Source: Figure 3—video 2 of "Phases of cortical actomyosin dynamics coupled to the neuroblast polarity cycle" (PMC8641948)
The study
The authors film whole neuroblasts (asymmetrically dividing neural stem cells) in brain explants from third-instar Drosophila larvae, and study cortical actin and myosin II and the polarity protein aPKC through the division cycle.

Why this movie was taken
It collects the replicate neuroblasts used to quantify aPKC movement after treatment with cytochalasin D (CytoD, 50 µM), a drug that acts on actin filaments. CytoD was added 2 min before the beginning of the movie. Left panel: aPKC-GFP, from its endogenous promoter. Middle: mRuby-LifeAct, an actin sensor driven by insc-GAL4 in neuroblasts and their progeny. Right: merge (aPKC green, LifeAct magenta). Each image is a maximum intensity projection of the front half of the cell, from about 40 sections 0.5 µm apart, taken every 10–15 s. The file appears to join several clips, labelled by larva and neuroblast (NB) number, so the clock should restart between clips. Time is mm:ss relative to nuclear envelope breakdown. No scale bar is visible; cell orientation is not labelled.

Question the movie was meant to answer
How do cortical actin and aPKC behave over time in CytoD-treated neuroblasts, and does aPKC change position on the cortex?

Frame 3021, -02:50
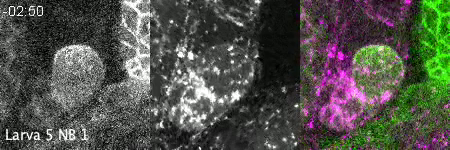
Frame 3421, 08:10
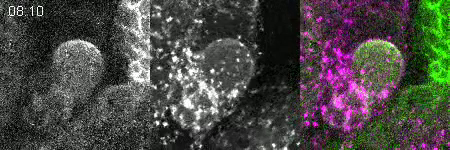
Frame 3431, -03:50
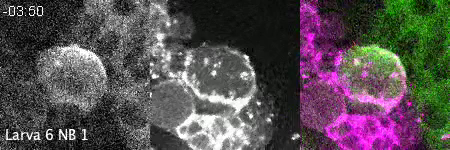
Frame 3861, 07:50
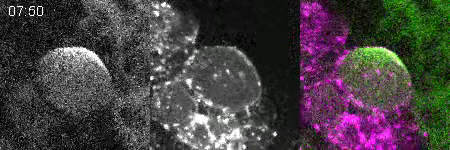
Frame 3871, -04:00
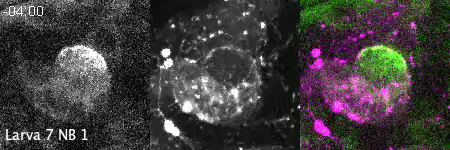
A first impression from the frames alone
A smooth neighbour gains LifeAct puncta while the mitotic neuroblast's puncta fade. Seen: at −03:50 and −01:10 this neighbour is round, with smooth LifeAct haze and almost no puncta, although the drug is already present. At 02:30 it is textured, and by 06:20 to 07:50 it carries discrete puncta and looks less round. Over the same period the followed neuroblast's puncta dim. Inference: if the neighbour began in mitosis and then left it, puncta formation under CytoD would depend on the cell cycle, suppressed in mitosis and permitted afterwards, rather than only on time in drug. The earlier notes do not use this cell, and it offers an internal test in the opposite direction. A slower drug effect on a non-mitotic cell, or a change of depth, could look similar.

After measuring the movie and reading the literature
Actin spots appear late in one neighbouring cell
In a fly brain treated with an actin drug, one neighbouring cell starts smooth and gains bright actin spots roughly seven minutes after the drug; it shows no sign of dividing, so an ordinary delayed drug effect is likelier than control by the cell cycle, although a shift in depth cannot be excluded.

The tests that would settle this finding - z-stacks, a nuclear marker and a solvent control of the same field - cannot be run on these files, and it rests on one cell of one.

Cytochalasin D blocks actin filament growth and commonly leaves actin gathered into dots. The first reader saw a smooth cell beside the Larva 6 neuroblast become dotted while the dividing neuroblast's dots dimmed, and proposed that leaving mitosis allowed dots to form.

The change is real. With a mask that follows the cell, its interior holds zero to two LifeAct spots until about 00:50 and mostly four to six after 01:50, while spot contrast rises several-fold and diffuse haze falls. The dots persist to 13:00 in two re-edited versions of the same recording; those are not repeats. The followed neuroblast fades modestly, with some overall signal loss.

The mitotic-exit reading is not supported. The neighbour has an aPKC-poor zone before and after the dots appear, well above a noise-only null in four of four epochs, and comparable to a neighbour with an obvious nucleus. The followed neuroblast largely loses its own dark zone at nuclear envelope breakdown. No furrow, daughters or crescent is seen. An intact nucleus is still an inference: the signal is dim and patchy, the zone is off-centre and moves, and one mask shift reverses it late.

Mitosis does not abolish dots: nine of eleven treated neuroblasts still average two or more in the last fifth of their clips, and Figure 3A shows many. Yet six of eleven end with fewer than they began with, three with more and two are flat, so a partial decline during mitosis remains possible. The one other neighbour counted, with a clear nucleus, had dots from the start and did not gain any.

A delayed drug effect fits best. The paper describes interphase cortex with large areas of little detectable actin, and says the drug typically acts within five minutes. If it was added two minutes before this clip, dots appeared around seven minutes later. Nearby progeny outlines break up as well, though earlier, so this cell's lag is unexplained. Cytochalasin-induced aggregates are known in human cells.

Depth is the main rival. The projection was framed on another cell, and the neighbour drifts. Gradual growth and persistence argue against a simple focus shift but do not exclude it, nor do they prove the dots belong to this cell.

What is left as new is a late onset in one cell, for an unknown reason. Its value is low.

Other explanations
1. Depth, cell movement or overlying cells: about 27%. For: projection framed on another cell; the neighbour drifts, its bright edge enters view and its aPKC pattern moves. Against: puncta grow gradually from faint to bright, lie over the centre and persist to 13:00 while the followed cell's outline hardly moves. Not excluded.
2. Mitotic exit permits puncta (the reader's idea): about 5%. Against: aPKC-poor zone before puncta, no division signs; 9 of 11 followed neuroblasts still average 2 or more spots in the last fifth of their clips, and Figure 3A/fig3-video1 show many puncta through mitosis. For: 6 of 11 followed neuroblasts end with fewer spots than at the start (L2NB2 4.0 to 3.6, L3NB1 1.9 to 0.6, L4NB1 3.4 to 2.0, L4NB3 2.7 to 0.4, L6NB1 4.1 to 3.0, L7NB1 4.6 to 3.4 after a 7.4 peak); 3 rise (L1NB1 3.6 to 6.0, L5NB1 5.0 to 5.8, L8NB1 3.4 to 4.0) and 2 are flat (L2NB1, L4NB2). A partial mitotic decline remains possible.
3. Ordinary interphase patches or pulses unrelated to the drug: about 8%. For: patches occur untreated. Against: many discrete dots accumulating and lasting over 10 min. No untreated neighbour was counted.

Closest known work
Nearest: PMC9225350 (opened): cytochalasins B and D turn the F-actin network of U2-OS cells into F-actin-rich aggregates, more at high dose. Same kind of drug response; differs in fixed human cells without cell-cycle staging in the passages read. Left as new: only the late onset in one Drosophila cell.
PMC8641948 (source, opened): same movies, puncta visible, low-actin interphase areas and drug lag described; no neighbour analysis.
PMC13035065 (opened): CytoD on neuroblasts (100 µM, 1 h), Kibra polarity; no puncta time course in passages read.
PMC6524966, PMC8174105 (opened): LatA, not CytoD, in neuroblasts.
PMC10331462 (search result only): Arp2/3 remodelling in mitotic neuroblasts.

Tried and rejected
Display scaling, splices, repeats: frame differences are steady and haze falls while spots rise. Fixed mask was confounded by drift, so replaced by a moving ellipse. aPKC dip: mask shifts weaken or reverse it; a noise null, split halves and positive and negative controls were then run: an aPKC-poor zone is real, its identity as a nucleus is inferred. Mitotic suppression: mixed result in 11 followed neuroblasts, 6 lower, 3 higher, 2 flat. Larva 1 neighbour: interphase puncta from the start, no gain. Searches for cell-cycle-dependent cytochalasin sensitivity found no match.

